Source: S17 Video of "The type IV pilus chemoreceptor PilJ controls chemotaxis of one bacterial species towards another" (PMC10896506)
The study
P. aeruginosa moves over surfaces by twitching, in which type IV pili extend, attach and retract. The authors alter genes of the Pil-Chp pathway, including its putative chemoreceptor PilJ, and film single cells alone or with Staphylococcus aureus, which secretes peptides, to test how twitching is directed.

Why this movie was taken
It films a P. aeruginosa mutant, pilJ ΔLBD1-2, whose PilJ lacks the periplasmic part holding both predicted ligand binding domains (residues 39-303) but keeps the transmembrane and cytoplasmic parts. It is mixed with wild type S. aureus (cocci, the round cells) on glass under an agarose pad. Single panel, phase contrast, 100x oil objective, no fluorescent marker; bacteria look dark. The printed clock gives h:min:s after inoculation, 3:00:01 to 5:00:01. Images were taken every 1 s and every 40th is shown, so frames are 40 s apart. Scale bar 10 µm.

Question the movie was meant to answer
How do P. aeruginosa cells with this altered PilJ behave over time near S. aureus, and does any movement relate to where S. aureus is?

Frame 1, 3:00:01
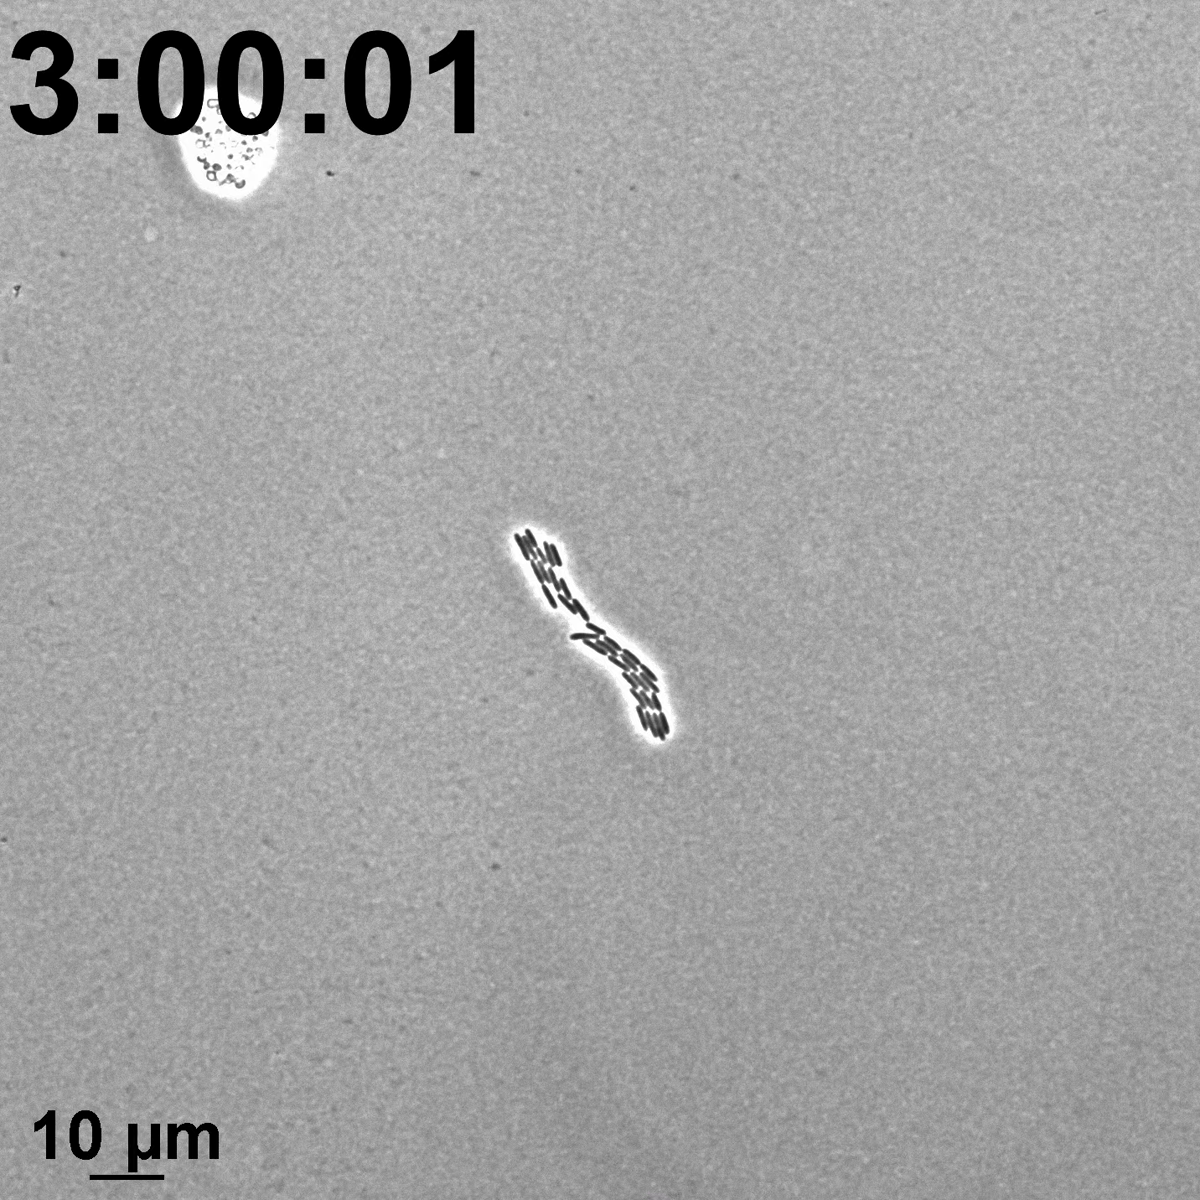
*P. aeruginosa* twitches by extending type IV pili from its poles, attaching them to a surface and retracting them to pull the cell along. In the Pil-Chp system, the proposed receptor PilJ sits at the inner membrane and signals through the kinase ChpA to response regulators that tune pilus extension and retraction, and with them cAMP levels and reversals. This mutant's PilJ has lost the periplasmic part where a ligand would be expected to bind, but keeps the part that signals to ChpA. The test is therefore whether cells can still twitch, and whether they can still bias movement toward peptides that probably diffuse from *S. aureus*.

At three hours the mutant is still one coherent group of roughly 30 rods, packed side by side and end to end in a bent, narrow raft about 35 µm long. This is probably a small clone, grown from one or a few founders, whose daughters have stayed together. No rods have left it as lone explorers. The *S. aureus* cocci form a compact, separate colony roughly 60 µm away. One end of the raft points roughly toward them, but a single frame cannot show attraction; growth along the founders' axis could produce the same alignment.

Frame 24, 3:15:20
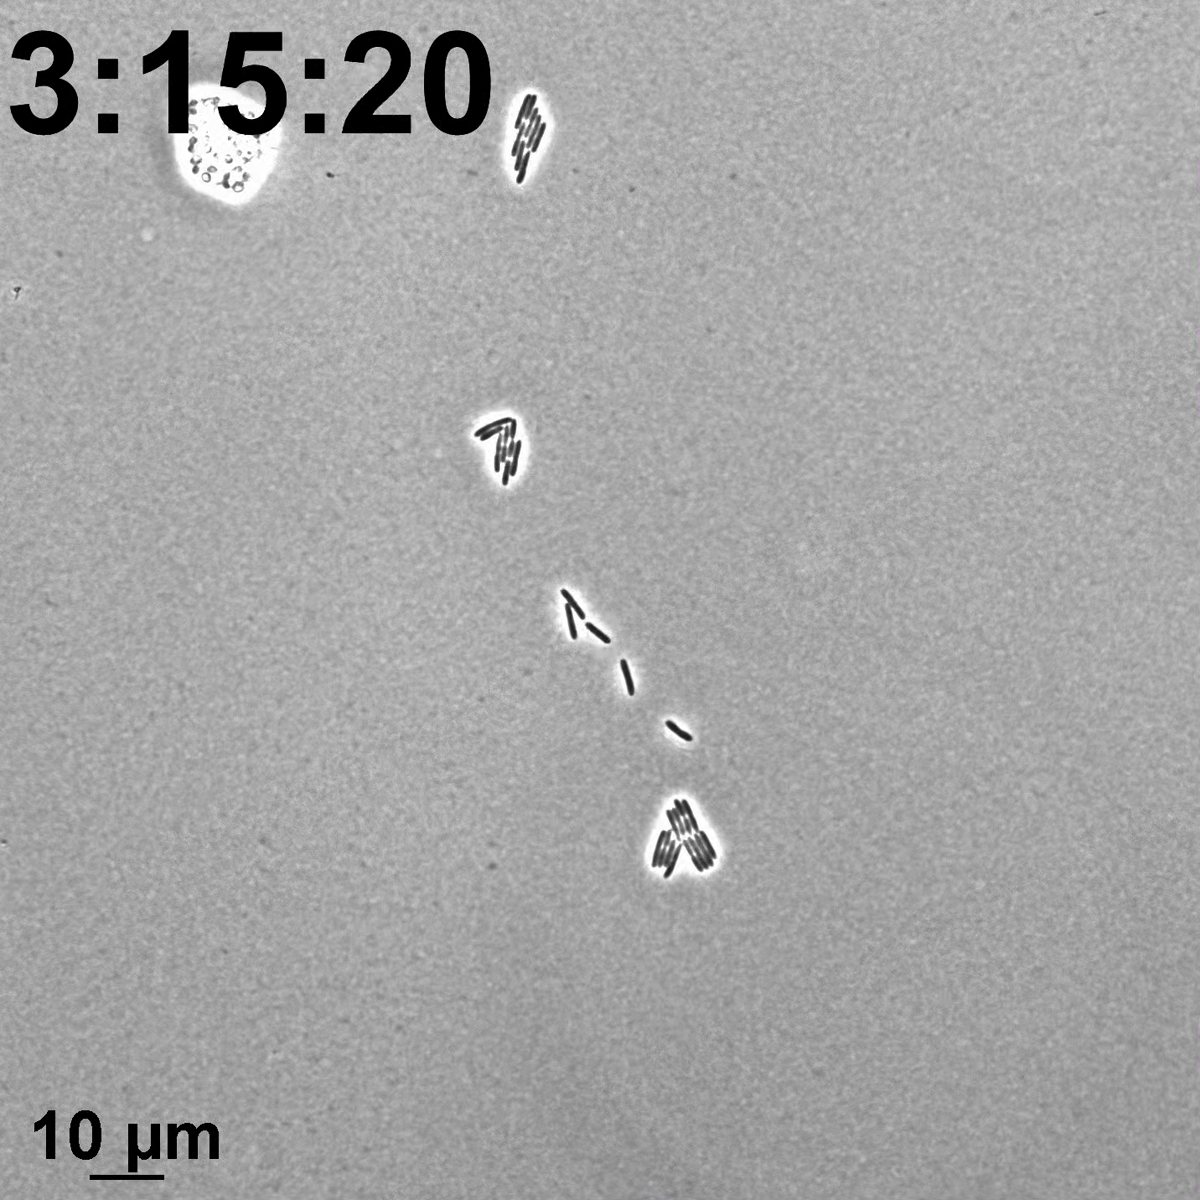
The mutant twitches, so losing PilJ's periplasmic domains has not abolished working pili. The raft first breaks near its middle by 3:00:40, rejoins by 3:03:20 as rods slide across the gap, and parts for good by 3:04:00. Its halves then pull apart in opposite directions, one shedding a vanguard of about eight aligned rods. This vanguard covers roughly 30 µm between 3:10 and 3:15, about 0.1 µm/s, far too fast for growth to push it. Its rods stay side by side and travel as a unit, probably because cell contacts and aligned pilus pulling hold them together.

Direction relates only loosely to *S. aureus*. The vanguard at first closes much of the gap, but then keeps going alongside the colony without turning in, getting almost no closer after 3:12:40. The other half withdraws from the cocci and stalls from about 3:10, as does the cluster the vanguard left behind. The few rods strung between make only short moves. So motility persists, but these paths give no clear sign of steering; one raft cannot rule out a weak bias.

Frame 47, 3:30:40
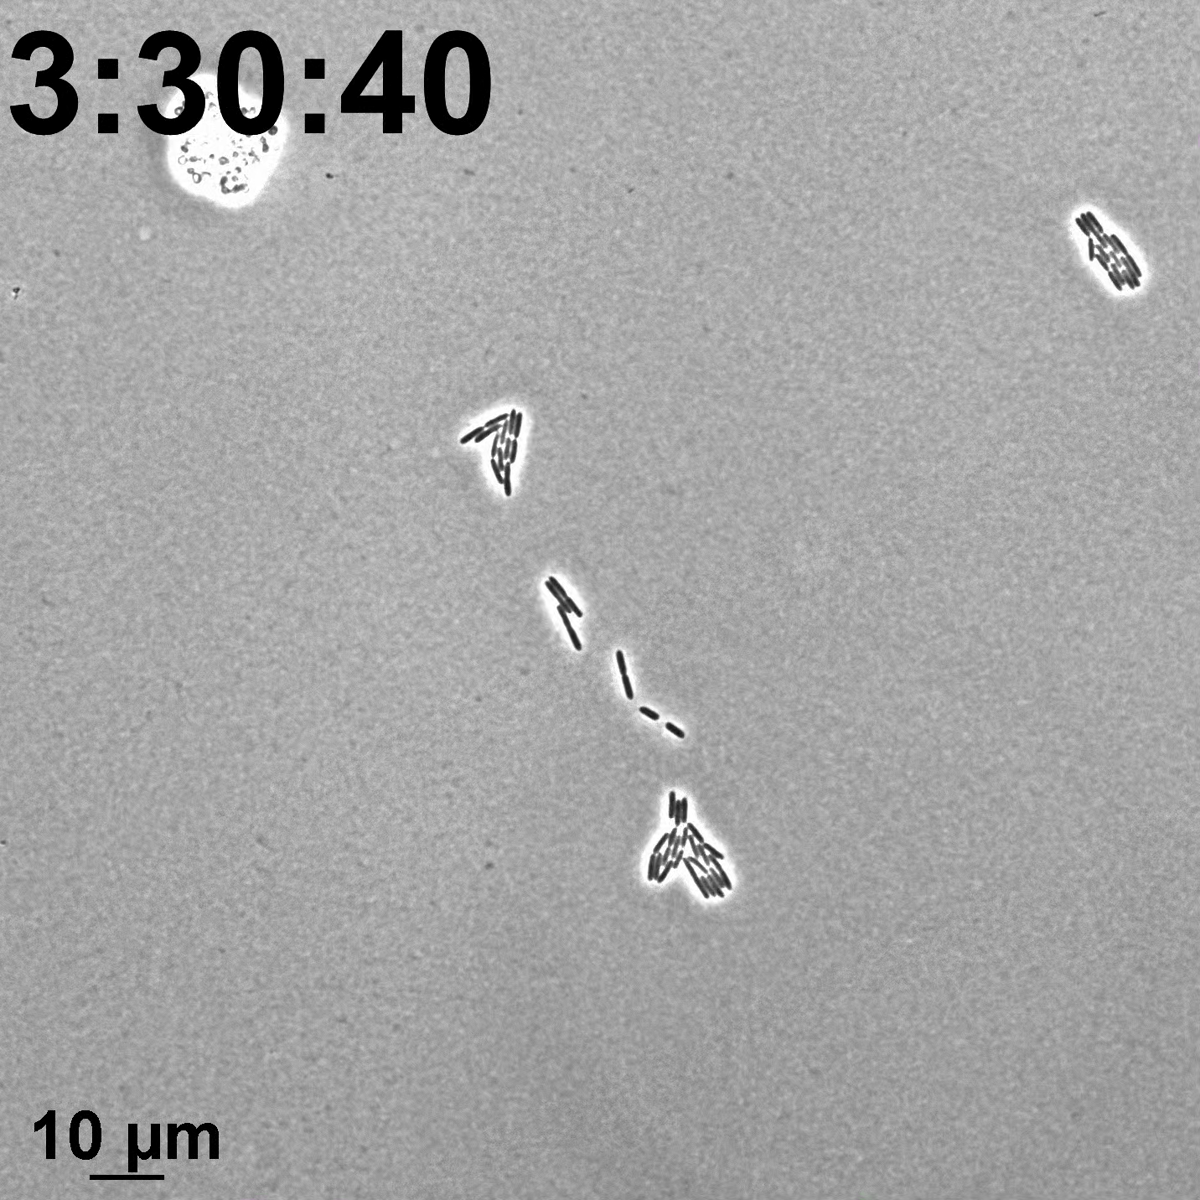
The vanguard twitches away from *S. aureus*, further weakening the case for attraction. Its aligned rods curve past the colony and travel about 90 µm as one unit, going from roughly 30 to 110 µm from the cocci. The raft keeps turning the same way along a smooth arc, with no clear reversal. It starts slowly, runs mostly at 0.1–0.2 µm/s, then slows from about 3:27 to under 0.05 µm/s on average. Polar pili pulling unevenly across the packed rods could produce such an arc. A cell sensing a falling attractant might be expected to reverse or turn back; this raft does neither, as if the truncated PilJ cannot report the change. However, reversal may simply be rare in a raft whose rods must switch together.

The cells left behind mainly grow. One stray rod rejoins its neighbours by 3:18, another divides by 3:30:40, and both larger clusters splay as their rods lengthen. Since these stationary sisters share the same genotype, the mutation does not set one level of motility; their pilus activity or adhesion probably differs.

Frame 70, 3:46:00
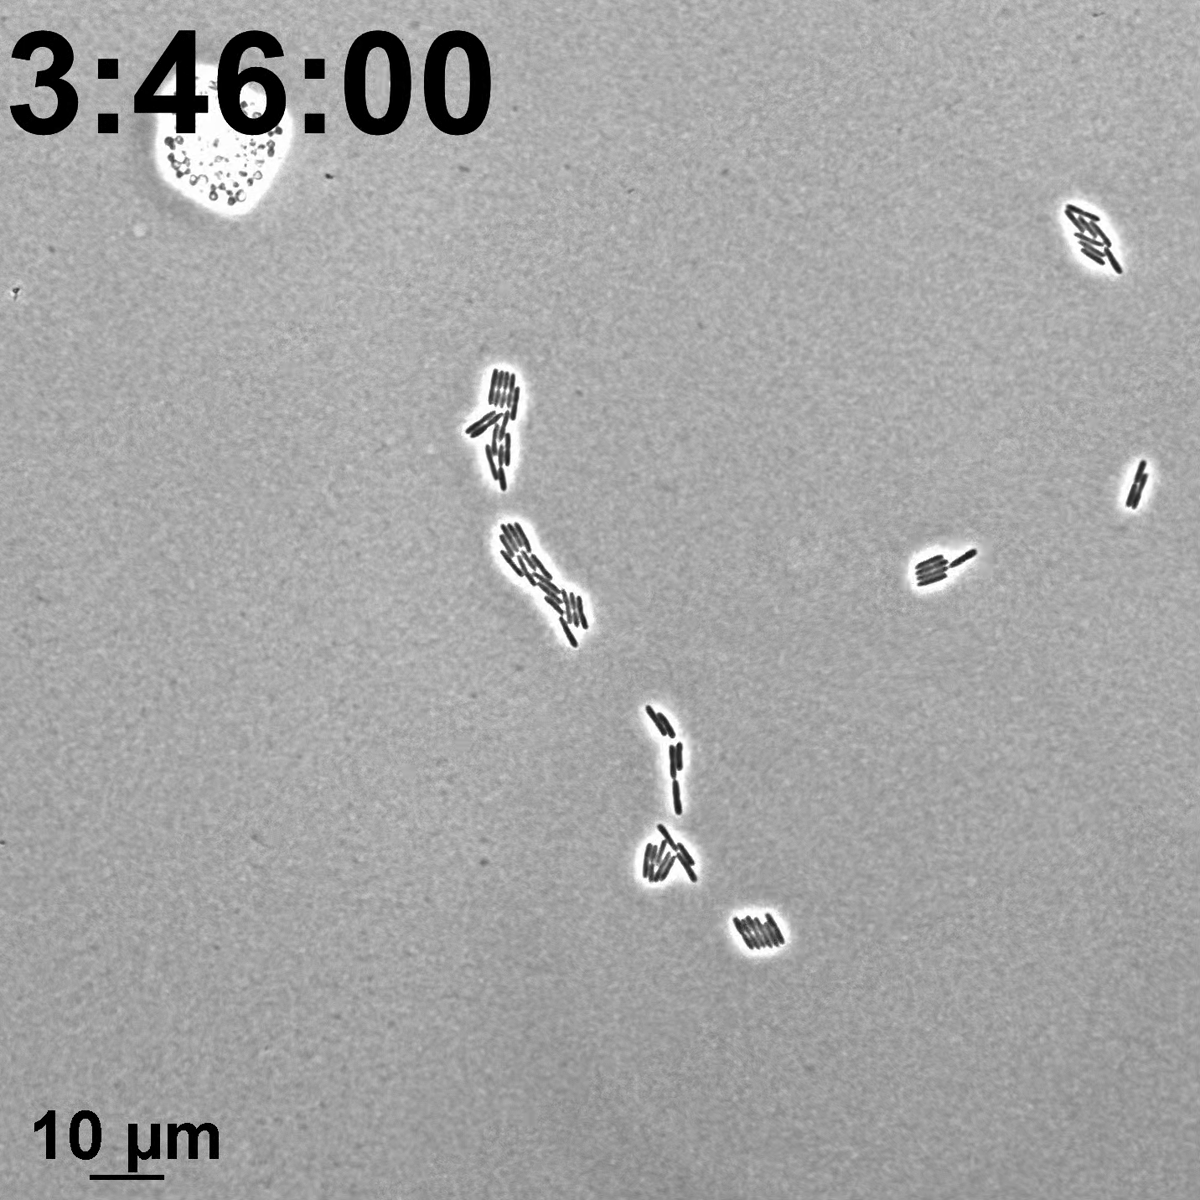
Rafts keep breaking up and twitching off in different directions, with no common response to *S. aureus*. By 3:38:40 the stalled vanguard splits. Some rods stay put, while a departing packet first moves on at about 0.1 µm/s, sheds a pair by 3:43:20, then curves back toward the colony's side of the field, ending some 100 µm from it. The packet seems to turn in the same sense as the earlier arc and does not point at the cocci, so this is more likely persistent uneven pulling than steering.

The rear cluster, stationary until about 3:40, also comes apart. A column extends from it by 3:43:20, and by 3:46:00 the chain nearer *S. aureus* has more than doubled its rods, too fast for division, so most of the column probably joined it. A second block moves about 6 µm the opposite way. Stalling is therefore temporary: pilus activity, or adhesion that resists it, probably changes over minutes. The *S. aureus* colony enlarges slightly, and no rod has reached it.

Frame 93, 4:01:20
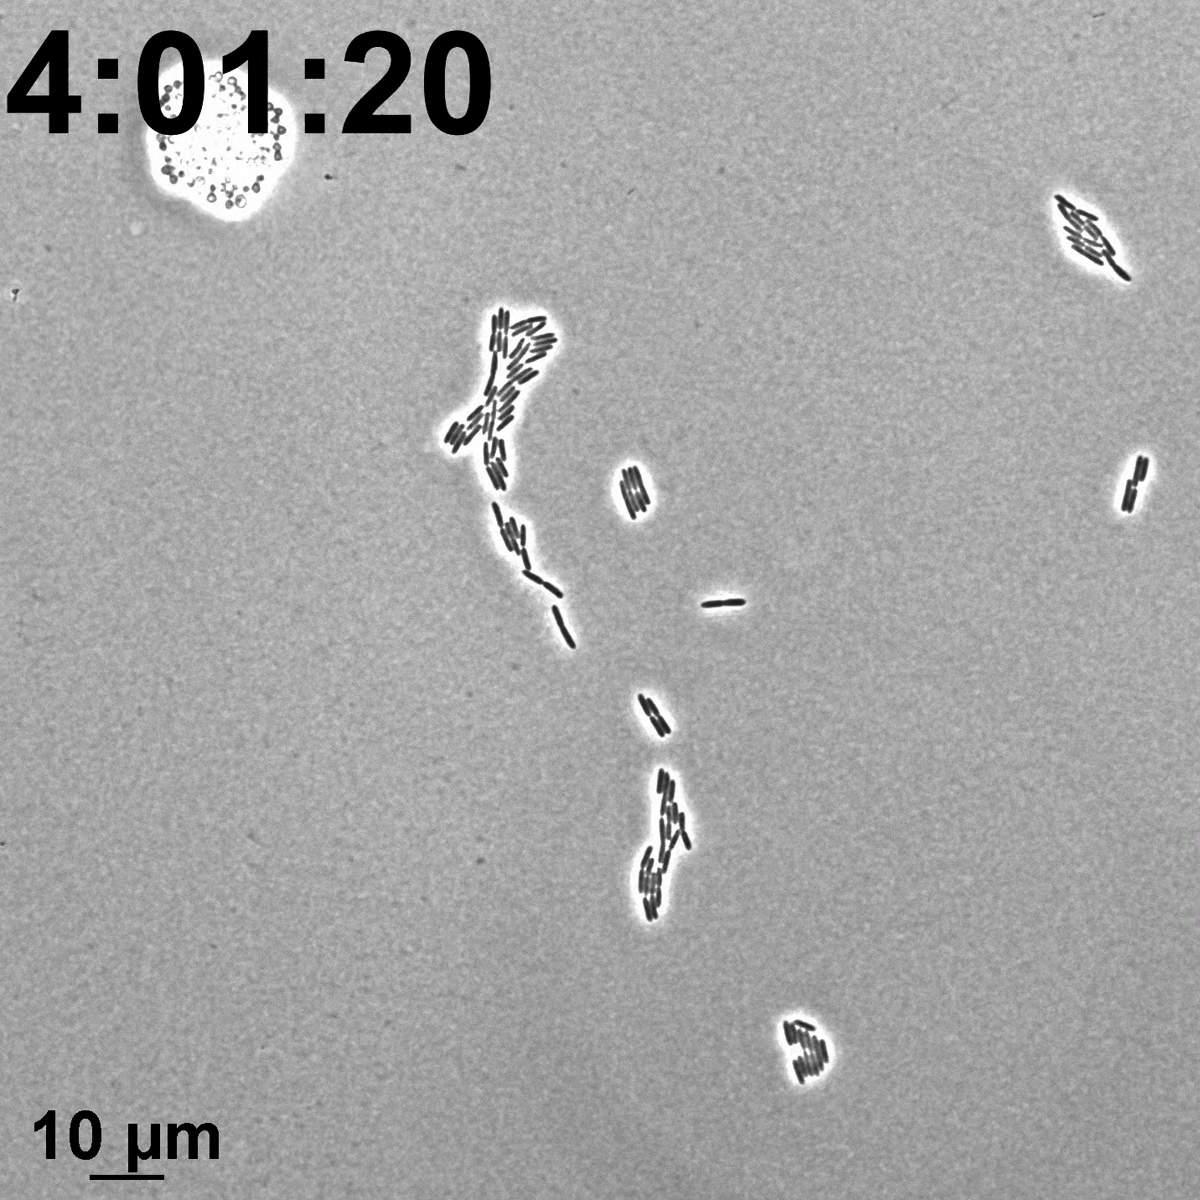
Mutant rods still twitch in bouts, and the groups head different ways rather than converging on *S. aureus*. The rear chain catches up with the cluster ahead by 3:48:40, and the merged raft advances roughly 8 µm, ending some 35 µm from the colony edge. Its head then veers aside, and by 3:58:40 the raft forks, with a side arm pointing in nearly the opposite direction to the veering head. This suggests that subgroups are pulling against one another.

The curving packet travels about 45 µm in two runs separated by a stall from about 3:51 to 3:56, and leaves rods behind before 3:58:40. Its last run points roughly at the cocci, the best hint of attraction so far. However, it continues the packet's habitual turn and stops again some 60 µm away, so chance is a sufficient explanation.

Meanwhile the second block twitches about 17 µm farther from the cocci, slows, then splays. The outlying clusters mainly lengthen in place, again showing that growth continues without twitching.

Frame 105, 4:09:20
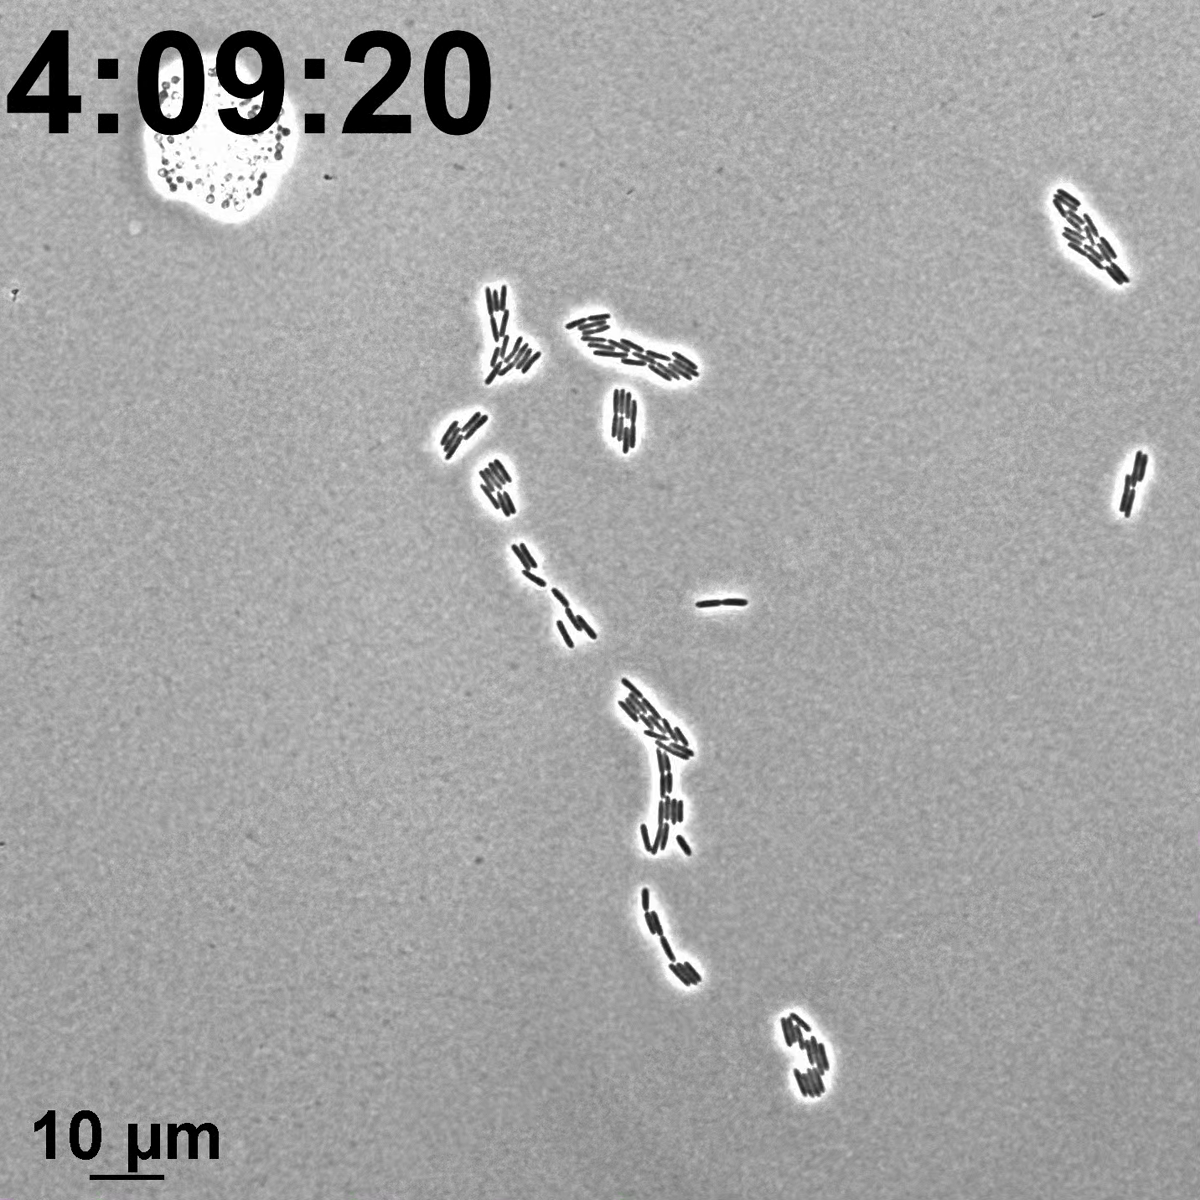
The mutant raft nearest *S. aureus* pulls itself apart, and its largest moving groups head away from or across the direction of the cocci. By 4:02:40 its tail breaks off and streams backward, covering about 20 µm by 4:05:20, at roughly 0.1 µm/s. It joins a stationary pair, then the rear cluster; by 4:09:20 about ten rods surround the pair, too many too soon for division. The column's withdrawal shows that group direction can reverse, perhaps through a switch in the active pilus pole, though individual rods were not tracked.

The raft's side-facing head also draws out and detaches by 4:09:20, moving sideways. The arm facing the cocci gains only about 3 µm and remains over 30 µm away. Meanwhile, the curving packet creeps about 10 µm, closing some distance but veering past the cocci, which weakens the earlier hint of attraction. From the rear cluster, another group departs by 4:08, moving farther away. Opposing pilus pulls at group ends probably explain this splitting better than a shared cue.

